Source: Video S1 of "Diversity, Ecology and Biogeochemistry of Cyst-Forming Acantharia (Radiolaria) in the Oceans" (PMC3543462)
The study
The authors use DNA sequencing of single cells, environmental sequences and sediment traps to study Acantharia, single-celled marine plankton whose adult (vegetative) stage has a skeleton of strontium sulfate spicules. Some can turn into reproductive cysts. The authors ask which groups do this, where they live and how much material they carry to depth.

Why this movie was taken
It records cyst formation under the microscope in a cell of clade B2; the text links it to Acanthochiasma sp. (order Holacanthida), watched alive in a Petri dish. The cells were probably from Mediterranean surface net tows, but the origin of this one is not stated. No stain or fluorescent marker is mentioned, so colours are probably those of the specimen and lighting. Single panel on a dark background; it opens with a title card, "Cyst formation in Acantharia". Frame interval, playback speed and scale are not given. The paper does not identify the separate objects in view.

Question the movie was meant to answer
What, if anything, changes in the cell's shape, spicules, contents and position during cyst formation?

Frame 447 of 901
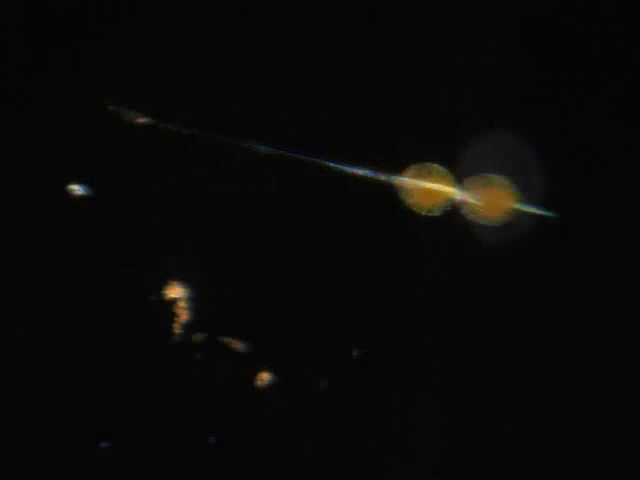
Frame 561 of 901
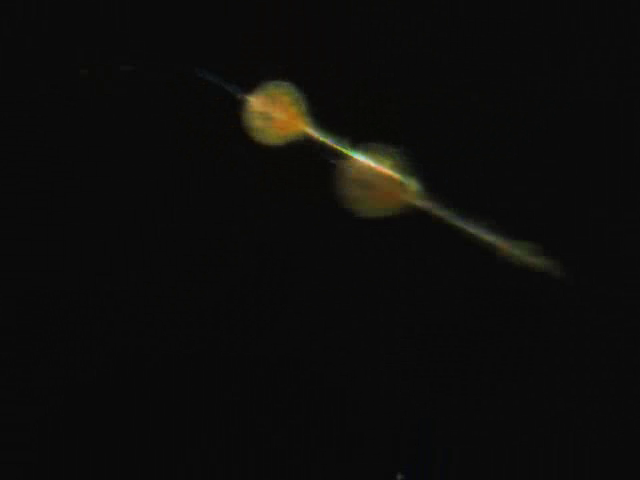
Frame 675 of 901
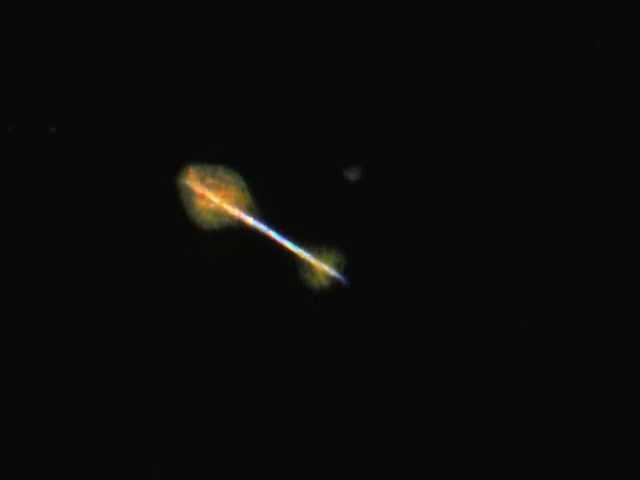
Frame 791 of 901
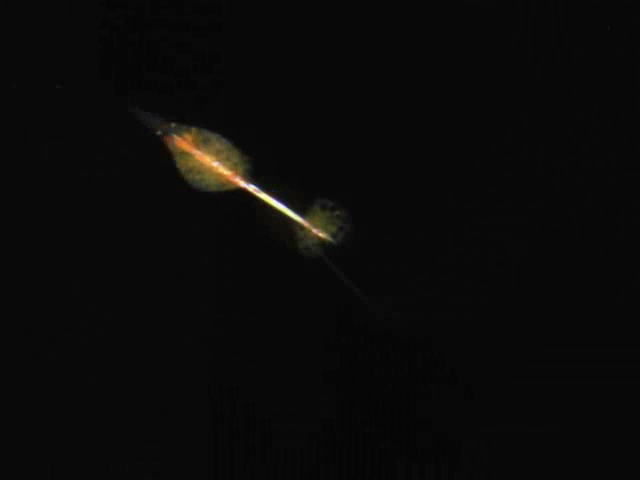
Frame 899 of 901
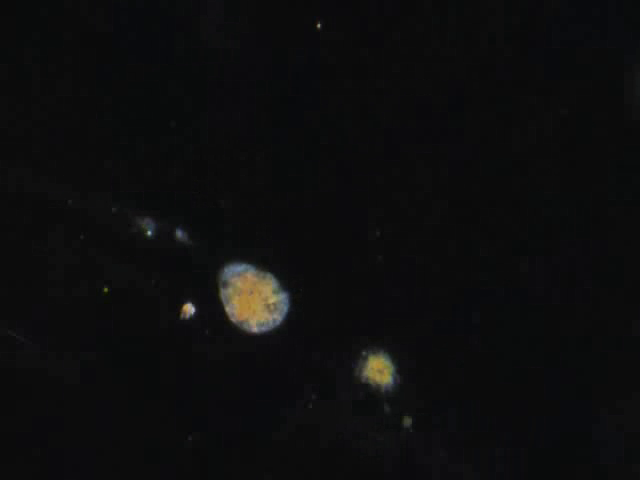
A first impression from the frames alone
Pigment gathers at whichever pole the rods are heading for, then spreads once they are gone. Seen: at 360-385 the deepest pigment lies near the leading pole, just before the sheaf emerges there at 411-447. During forward emergence at 488-561 it concentrates at the forward exit. At 719-822, when the rear tip slides back out, a deep streak runs along the rods toward the rear pole. At 847-873, with rods gone, pigment is granular and fairly even across the core. Inference: endoplasm is coupled to the rods and pulled with them, or the contractile drive sits in the pigmented cytoplasm and moves ahead of them. Pigment position could then be a natural readout of sliding direction. Each note saw a local pigment position; the correlation across reversals was not stated.

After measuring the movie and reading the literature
Orange cell contents shift but don't predict rods
In a slide show of one plankton cell shedding its mineral rods, the orange interior moved once from the front half to the back half, but across 22 distinct poses its position did not reliably follow or forecast the direction in which the rods slid.

The claim is that pigment gathers at whichever pole of this encysting acantharian the spicules are heading for, then evens out when they are gone. The test that matters came out against it: over 22 distinct poses, pigment position against the next sheaf displacement gives rho -0.08 to 0.27 (circular-shift p 0.33-0.90), with the same sign in 6, 10 and 7 of 14 clear steps for three pigment indices; against the previous displacement, 0.18-0.42 (p 0.19-0.62) and 9-10 of 14. Timing, viewing angle and repeat cells cannot be tested.

The file is a slide show of photographs joined by dissolves, with changing zoom, rotation and exposure and unknown intervals. Several cited frames are two superposed photographs.

I straightened the clean stills along the rods and measured the pigment centroid outside the rod band. The plainly forward core is found at 107-375 (+0.075 to +0.15 half-lengths). As it is forward from the start, its place at 360-385 is no special prelude. While rods emerge forward at 393-441, two colour indices disagree in sign. Forward bias is weak at 461-567 and clearer at 577-617. Between 669 and 681 pigment moves to the rear half, reaching -0.10 at 719. That flip survives wider rod exclusion, though smaller. It accompanies retreat of the front tip and precedes rear protrusion at 709. It is 1 event in 1 cell. By my grouping 3 of 6 episodes agree with the rule, 1 disagrees (749-787) and 2 are ambiguous, including 805, where both sheaf ends are exposed further. After rod loss the pigment is still off-centre across the axis by +0.07 to +0.14, so an even spread is not confirmed.

No cause is shown. Stage-linked redistribution of cell contents is my leading account at 35%, but its simplest form also failed: outline skewness does not track pigment (rho -0.08 to 0.55, p 0.17-0.83, frames 393-837) and hardly changes at the flip. Loose drag by the rods (30%) remains possible; pigment as the drive (5%) has least support.

The source paper reports crawling, expulsion of all spicules but one, expelled cytoplasm and frequent death. It has no passage on pigment or endoplasm, and Fig. 2's picture of this stage is saturated. Searches found nothing closer. What is left as new is small: one unreported flip in one cell. Real-time video of several cells at fixed exposure would decide.

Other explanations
1. Endoplasm loosely dragged by the rods (about 30%). For: the flip in stills 669-681 accompanies retreat of the front tip (3.88 -> 3.67 -> 2.93 half-lengths by 709); previous-displacement correlations are all positive (0.18-0.42 on poses). Against: none is significant; at 749-787 the front tip lies further forward (3.1 -> 3.6) while pigment is not forward; 1 of 6 episodes disagrees and 2 are ambiguous.
2. Pigmented cytoplasm leads or drives sliding (about 5%). For: the flip is seen two stills (681, 699) before the rear tip protrudes at 709. Against: next-displacement rho -0.08 to 0.27, same sign 6, 10, 7 of 14; the front tip is already retreating at 681; intervals are unknown.
3. Optical effect as main cause (about 15%): rod glare, exposure, tilt, colour fringing. For: exposure and focus change between stills, the indices disagree at 393-441, cross-axis offsets reach 0.18. Against: saturated pixels are at most about 4%; the flip survives wider rod exclusion (+0.025 -> -0.030, smaller); a roll about the rod axis cannot reverse axial sign.
4. Dying-cell or unrelated internal rearrangement (about 15%): the paper says most such cells died; not testable here.

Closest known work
Nearest opened: PMC3543462, the source paper. Same movie; reports spicule and cytoplasm expulsion; what is left as new is one front-to-back pigment flip in one cell. PMC11629782 (opened, passages): Arctic cyst-forming Acantharia, relates its clade B to Acanthochiasma and mentions spicule absorption in encysting cells; no pigment motion in the passages read. PMC8857179 and PMC6120437 (not opened; abstract openings only): skeleton structure; symbionts of clade F. Eight searches returned no paper on endoplasm position during spicule shedding; the older acantharian monographs were not reachable.

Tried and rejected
Tests needed: (a) pigment sign vs sliding direction: run, not significant. (b) lead vs lag in time: cannot be run, no frame times. (c) second viewing angle, fixed exposure, more cells: cannot be run. (d) body-shape coupling: run, not significant; I withdrew my statement that a rear-pointed outline explains the flip and lowered that account from 65% to 35%.
First rod-length estimate merged debris and other rods; replaced by an axis profile. Parametric p as low as 0.01 (half-difference index) was rejected because neighbouring stills are near-duplicates: circular shifts give 0.12-0.45, merged poses 0.19-0.33. Continuity of the leading pole across 385 -> 393, where the scene rotates, is assumed. Positive control: the measure finds the visibly forward core at 107-375.

